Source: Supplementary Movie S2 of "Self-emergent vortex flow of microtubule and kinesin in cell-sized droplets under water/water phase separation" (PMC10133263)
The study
The authors mix two water-soluble polymers, dextran (DEX) and polyethylene glycol (PEG), which separate into DEX-rich droplets (about 10–100 µm) in a PEG-rich, also watery, surrounding. They add microtubules (MTs), a motor protein and ATP to ask what motor proteins do in such droplets. There are no living cells. The motor is an engineered four-headed kinesin (KIF5B heads on an Eg5 tail) that can cross-link MTs.

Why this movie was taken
It follows droplets containing MTs (1.8 µM), kinesin (42 nM) and ATP (10 mM), prepared by vortex mixing. Confocal microscopy, three panels of the same field: left, red, MTs labelled with ATTO647N; middle, green, kinesin fused to eGFP; right, grey, transmitted light, showing the droplet outlines. Droplets are semi-spherical and rest on a glass slide; the imaging plane is about mid-height. The printed clock runs from 00:00 to 29:50, read as min:s, so about 10 s per frame over 180 frames. Scale bar 50 µm.

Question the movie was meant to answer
With ATP present, how are MTs and kinesin distributed in the droplets, and does their arrangement or movement change over time?

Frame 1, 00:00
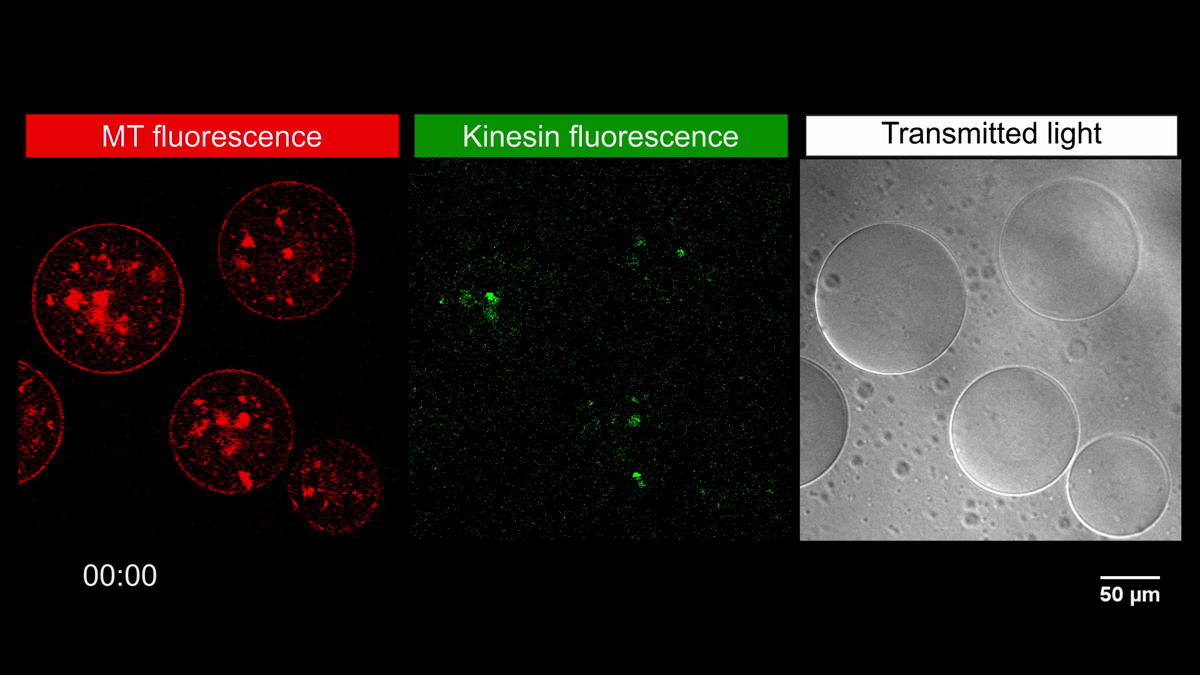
Microtubules and their motors are confined here in cell-sized, membrane-free compartments. MTs partition into the DEX-rich phase: their signal fills the droplets and is almost absent from the surrounding PEG. Each of the four-headed kinesin's two head pairs can grip a different MT. Fuelled by ATP, conventional kinesin heads walk toward MT plus ends, so a motor bridging two filaments can slide antiparallel MTs apart or gather like ends together; in other mixtures this yields extending bundles or asters. Polymer crowding can also bundle MTs passively, without any motor. The experiment asks whether motor activity reorganises the MTs inside the droplet or at its liquid interface.

At the start, the MTs are already unevenly distributed. Many form irregular clumps several micrometres or more across, others remain as fine specks in the interior, and a thin, nearly continuous layer lines the interface, probably because adsorbed filaments lower the interfacial energy. Detectable kinesin coincides with some of the larger MT clumps, including one against the edge of the central droplet, while the rim shows no kinesin above noise. Motors therefore seem concentrated where MTs are bundled, consistent with cross-linking, although dim bound motor could go undetected. Clumping probably began during mixing; one frame cannot show whether the motors are moving anything.

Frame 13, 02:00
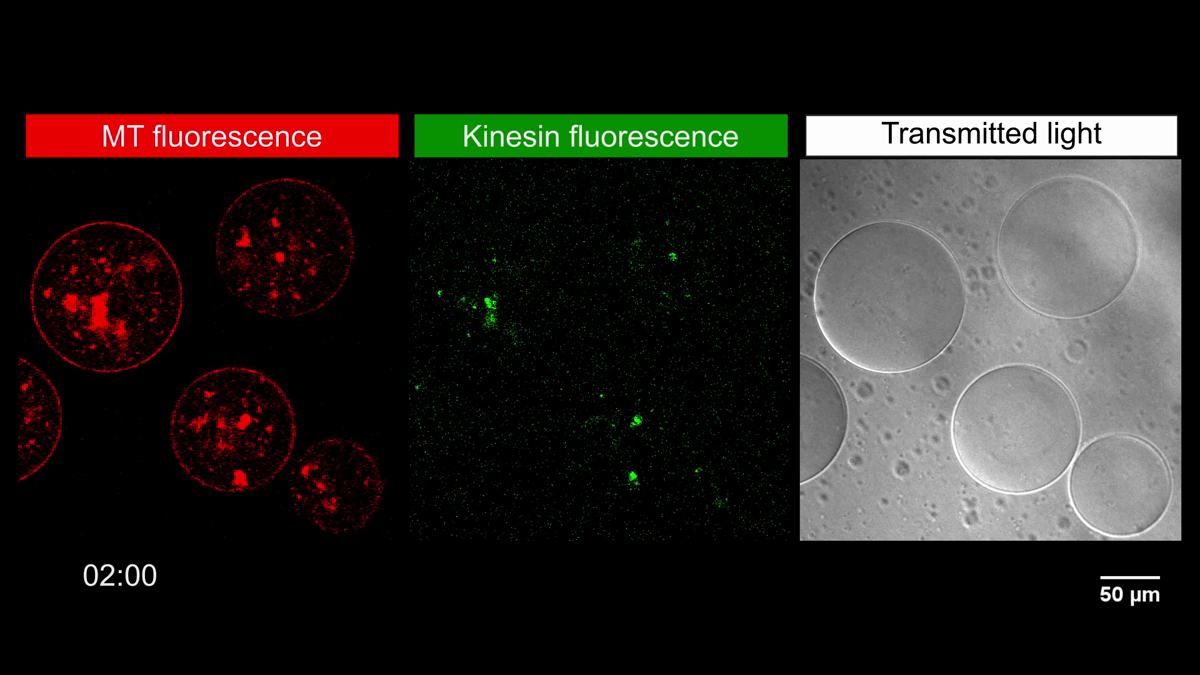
The droplet contents are already moving as a whole, and the MT–kinesin clumps ride along without coming apart. In the central droplet, a small kinesin-bearing clump slides about 10 µm along the upper inner edge while the large lower clump slides about 5 µm along the opposite edge the other way, with edge speeds near 0.1 µm per second. That is a single vortex, or the droplet turning bodily. In the upper droplet, a kinesin-bearing mid-droplet clump moves about 7 µm one way while MTs along the lower edge go the other. Motion ordered across a whole droplet is better explained by fluid flow than by separate motors pulling on separate clumps; leftover motion from mixing and settling could contribute this early, as could motor forces.

In the largest droplet the main clump becomes blockier and denser, its tail fading somewhat, while kinesin stretches along it rather than marking mainly its upper end. Kinesin stays with the same clumps, which supports the idea that it is held there as a cross-linker. Free kinesin typically walks near 0.5–1 µm per second, several times faster than these clumps, so they are not cargo carried along single MTs. Interfacial MTs persist, any kinesin there being too dim to see in single frames, and no asters or extending bundles have appeared.

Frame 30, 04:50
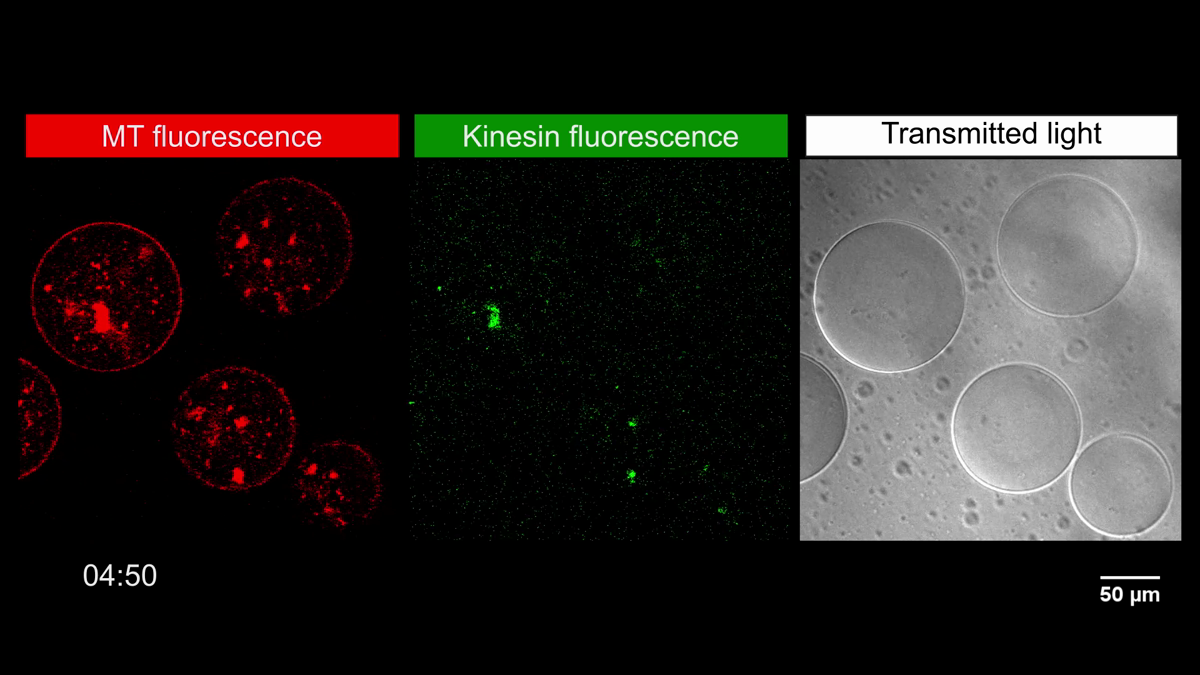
Two processes run side by side: flow carries the contents of the smaller droplets, and the largest MT–kinesin clump tightens. In the upper droplet the kinesin-bearing mid-droplet clump moves another 11 µm, at about 0.06 µm per second, while MTs along its lower edge move the opposite way. In the central droplet a small kinesin-bearing clump slides about 15 µm along the upper edge, and the mid-droplet clump starts to drift back the other way, losing MT and kinesin signal, probably by sinking or rotating out of the section. The lower rim clump slows to a stop, so the early one-way rotation is giving way to a different flow pattern.

The largest clump shrinks in section by roughly a sixth while its kinesin signal grows denser over the same MTs. This fits cross-linking motors pulling filaments into a tighter network, though crowding or rotation could do the same. The neighbouring clump fades without visibly joining it.

The interfacial MT layer is also moving. Its fine texture slides along the interface of the central and upper droplets, and the layer thins on one side while persisting on the other, which bleaching alone would not do. Averaging the first five minutes reveals weak kinesin on the MT-rich side of the interface, so motor is present there although single frames miss it.

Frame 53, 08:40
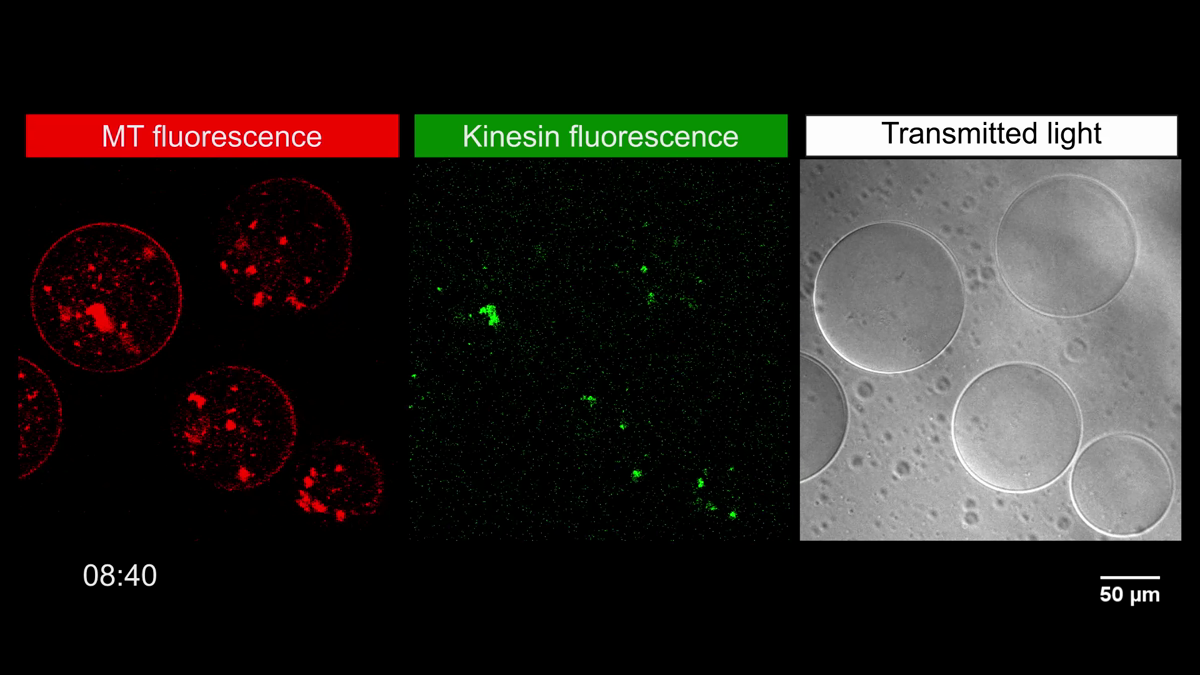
Kinesin-bearing MT bundles become more prominent while a two-way flow takes hold in the central and upper droplets. In the central droplet, a loose MT patch tightens into a dense arc as it moves about 11 µm along the edge, and its kinesin goes from faint to clear, more than tripling. That pairing fits motors cross-linking and gathering filaments, although passive bundling or movement into focus could contribute. In the smallest droplet, larger MT clumps collect near one side of the rim, mostly after about 07:20, and kinesin spots multiply with them; the upper droplet gains clumps and kinesin too.

The mid-droplet clump in the central droplet moves about 8 µm away from the MT-rich side, while the arc, and now also the lower rim clump, move along the interface toward it. The upper droplet's mid-droplet clump does the same, covering about 16 µm at nearly 0.07 µm per second. So interface-ward and return streams are forming.

The largest clump turns by about 20 degrees without changing area, its kinesin bending with it into a hook, so it behaves as one coherent network.

Interfacial MTs are lost from one side of the central and upper droplets, the central layer now covering about two-thirds of the edge. Its texture slides from both flanks toward the surviving side, so the layer is gathering into a cap rather than merely tilting out of focus.

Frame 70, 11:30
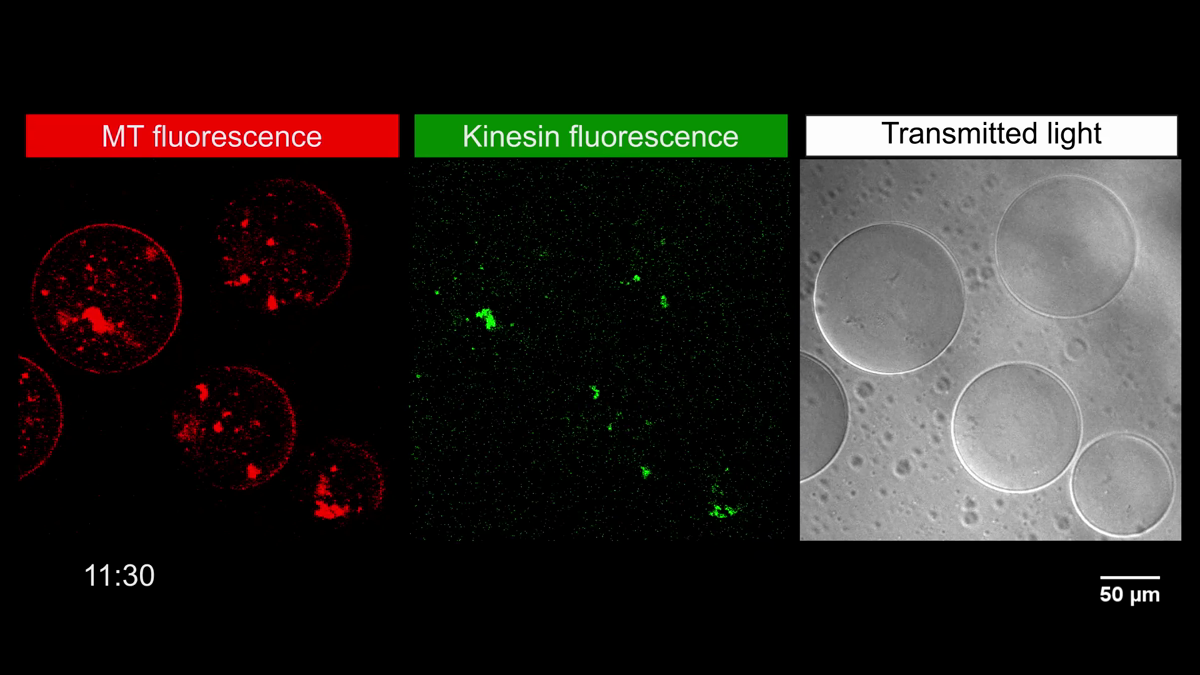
Internal circulation carries the MT–kinesin bundles, and in the smallest droplet it brings them together. There, separate clumps along one side slide around the edge and pack into one nearly continuous mass at the lower rim, and the scattered kinesin spots regroup into a band on the same MTs. Cross-linking motors could hold such contacts together, but crowding could too.

In the central and upper droplets, bundles near the lower rim move one way while mid-droplet bundles move the other, each by about 10 µm at a steady pace. In the upper droplet the leading mid-droplet clump has now reached the edge opposite the MT-rich side, where the return stream must turn. Because the droplets share this pattern, flow is likelier than local pulling between two bundles, though what drives it is unclear; contraction of the MT layer at the interface could drag the fluid. The central droplet's arc turns upright with its kinesin and keeps its compact form, so it behaves as a cohesive network. The loose MT patch beside it stays diffuse, with only faint kinesin.

The largest droplet circulates too, more slowly, at roughly 0.03 µm per second: its specks drift back through the middle and toward the MT-rich side along the edges. Its largest clump keeps its area and turns about another 13 degrees.

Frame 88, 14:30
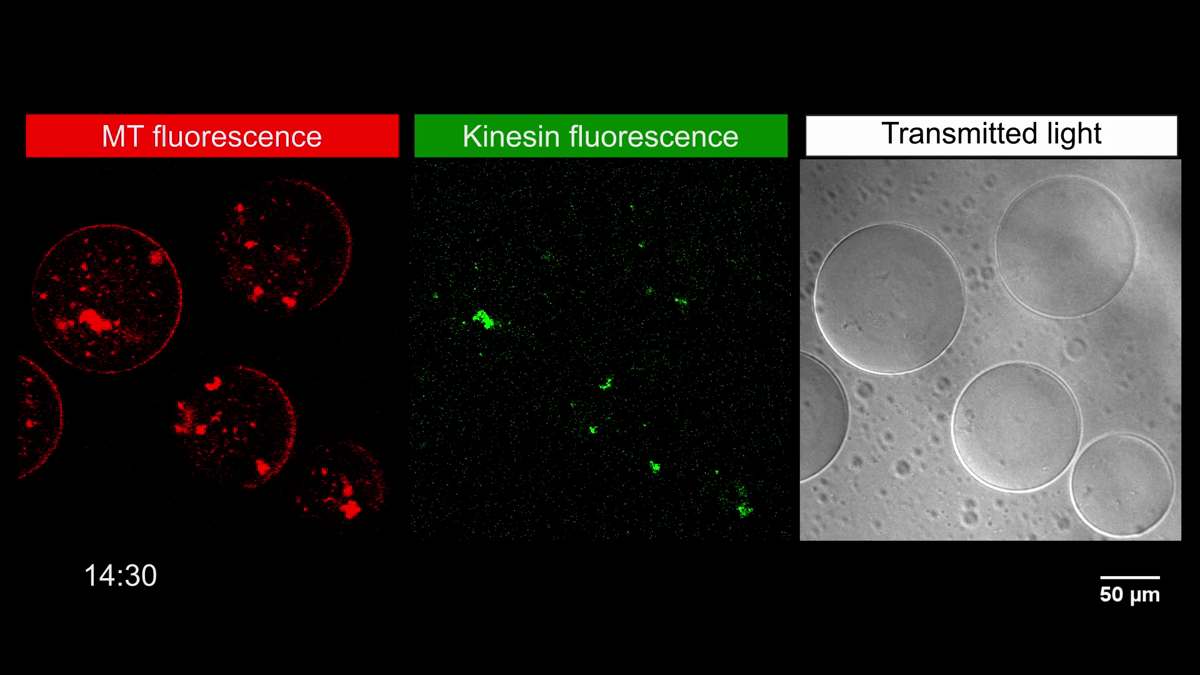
Two mirrored circulation loops carry the bundles in the central and upper droplets. In the central droplet, the kinesin-bearing arc and the lower rim bundle both move about 10 µm along the interface toward the side with the stronger MT layer, while the mid-droplet bundle returns about 15 µm the other way to reach the loose MT patch. In the upper droplet one kinesin-bearing clump shows the turn itself: after drifting back through the middle it has rounded the far edge and now moves about 18 µm along the lower interface. The arc turns but keeps its shape and kinesin, so its cross-links probably withstand this flow.

The interfacial MT layer takes part. Its texture slides from both flanks toward the middle of the MT-rich side and slows there, so the layer gathers into a cap. Flow driven by a tension gradient or moving PEG could sweep adsorbed MTs this way; alternatively, motors could contract the layer and drag the fluid. Averaged frames show weak kinesin on the MT-rich interface and none where the MTs have gone, so the second is possible.

In the smallest droplet, the MT–kinesin mass slides about 18 µm along the rim and becomes more compact, while MT pieces beside it separate. The largest droplet follows at about 0.04 µm per second: its MT layer is thinning on the side away from the cap, and its main clump turns about 15 degrees.

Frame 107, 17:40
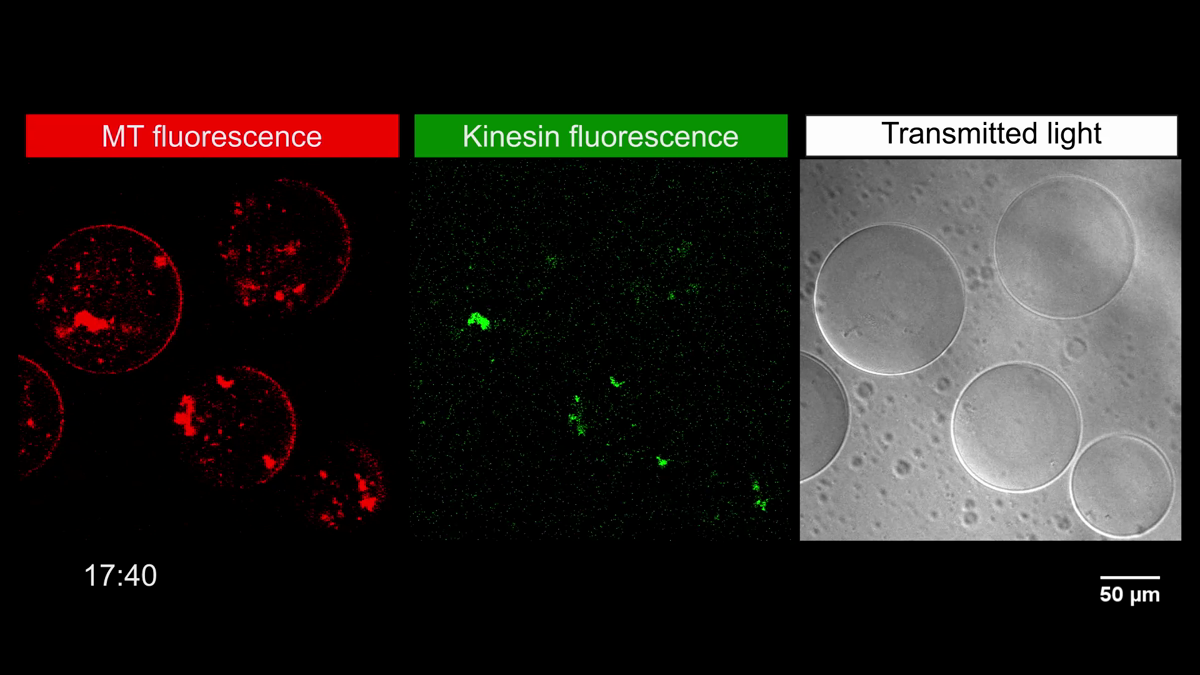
The kinesin-bearing mid-droplet bundle in the central droplet has now merged with the loose MT patch, apparently because return flow pressed them together at the upstream pole. They touch by about 15:30, become a branched mass by 16:00, then tighten into a dense upright column. The patch already carried a kinesin spot at its upper tip; with the bundle's kinesin added, several spots now lie along the column. Motors may be drawing in filaments, or compaction may simply concentrate them. Flow can explain the encounter; cross-links or crowding probably hold the merged mass together where the flow should divide.

Meanwhile the arc and lower rim bundle keep creeping 5–10 µm along the interface, supporting the two-loop circulation. The upper droplet behaves alike: its lower bundles move toward the MT-rich rim, the trailing one gaining on the leader, while looser MTs gather upstream with little detectable kinesin.

In the smallest droplet, the MT–kinesin mass travels about 17 µm across to the MT-rich rim and comes to lie along it as two pieces, so its downstream end gathers material just as the interface does. In the largest droplet the middle flows back at nearly 0.05 µm per second and the MT layer keeps withdrawing from the upstream side; its main clump drifts about 4 µm upstream and turns slightly, its area unchanged.

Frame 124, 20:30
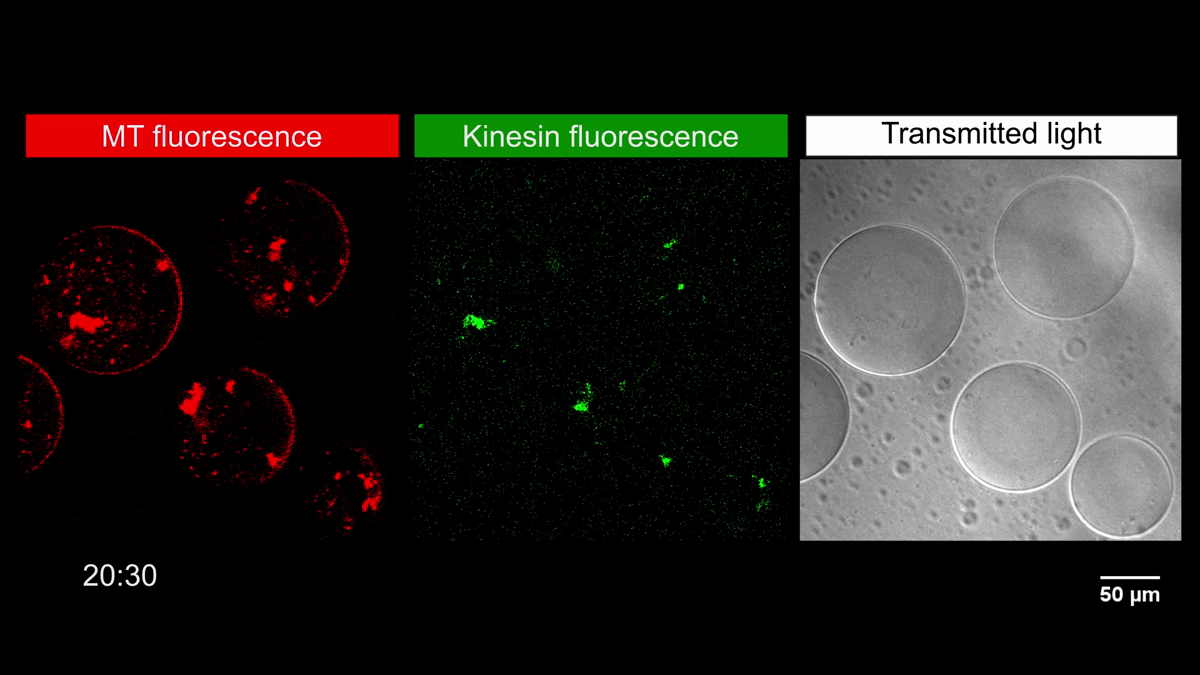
Circulation now carries the merged MT–kinesin mass past the upstream pole of the central droplet, so the meeting point was only temporary. The mass slides roughly 10–15 µm along the edge, following the arc into the same loop. It stays in one piece while its trailing lower end thins to a diffuse tail, and kinesin changes from scattered spots to a denser patch near its lower side. Cross-links probably hold the core against the flow while less connected MTs are drawn out.

The upper droplet now repeats the central one's gathering. Its loose mid-droplet MTs travel about 10 µm upstream and tighten into a compact bundle as faint kinesin becomes a clear spot, while bundles near both edges move the opposite way. A second, kinesin-poor MT mass brightens beside it and touches it by about 20:10. Motor-driven tightening, crowding and movement into focus remain possible.

The arc shrinks and its kinesin dims, probably because it is leaving the optical section, though loosening is possible. The largest droplet shows the same two loops, returning through the middle at about 0.05 µm per second and carrying its main clump about 4 µm upstream as it turns. Its MT layer now covers only about two-thirds of the edge. Averaged frames show kinesin more clearly on the MT-rich interfaces than in the first minutes.

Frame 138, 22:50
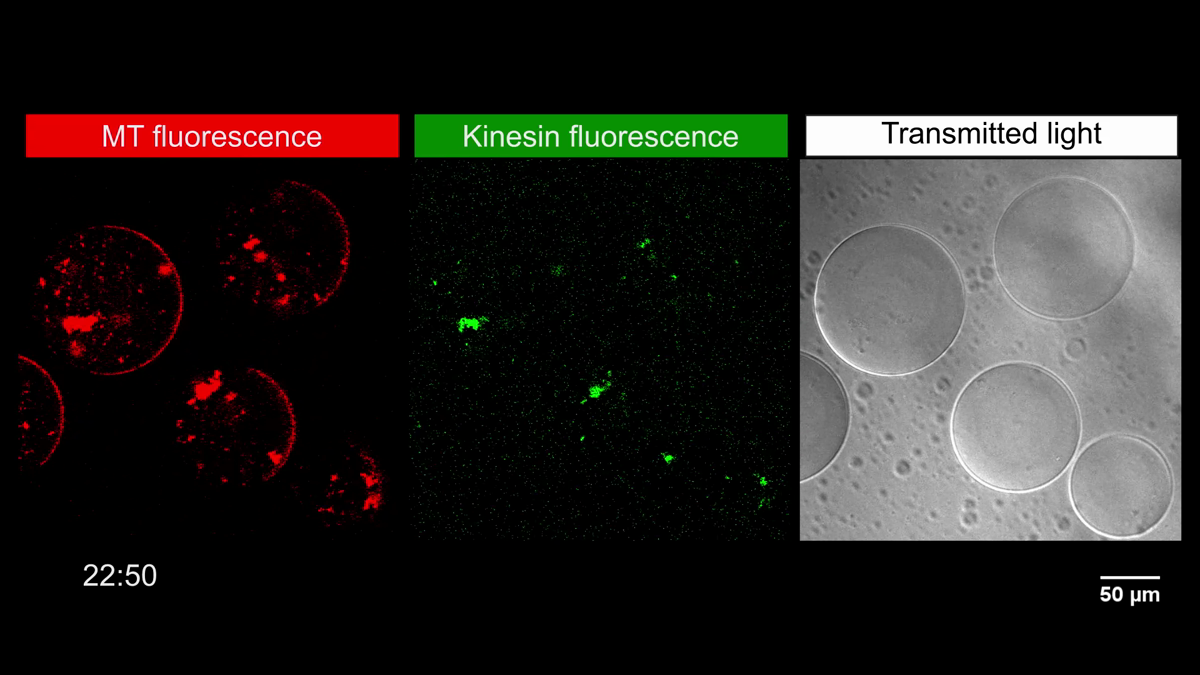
The flow is quickening, and it shears apart two MT masses that had come into contact in the upper droplet. The kinesin-rich bundle travels about 21 µm upstream, near 0.15 µm per second, while its kinesin-poor neighbour covers only about 12 µm; they part after about 21:50 and end roughly 13 µm apart. They differed in kinesin throughout, so this is probably two weakly joined masses carried at different speeds by a return stream that is fastest along its middle, rather than one bundle torn in half. Contact alone therefore does not build a network; strong cross-linking may be needed. Rotation could also open the gap.

In the central droplet, the MT–kinesin mass moves about 15 µm along the edge and tilts, with kinesin stretched along it, and stays whole. It closes on the arc, which shifts inward and dims, its kinesin weaker but still present, fitting exit from the section or loosening. The lower rim bundle nearly stalls beside the MT-rich interface, perhaps as flow weakens where the two interfacial streams meet. The largest clump shifts about 5 µm upstream, keeps turning and keeps its kinesin.

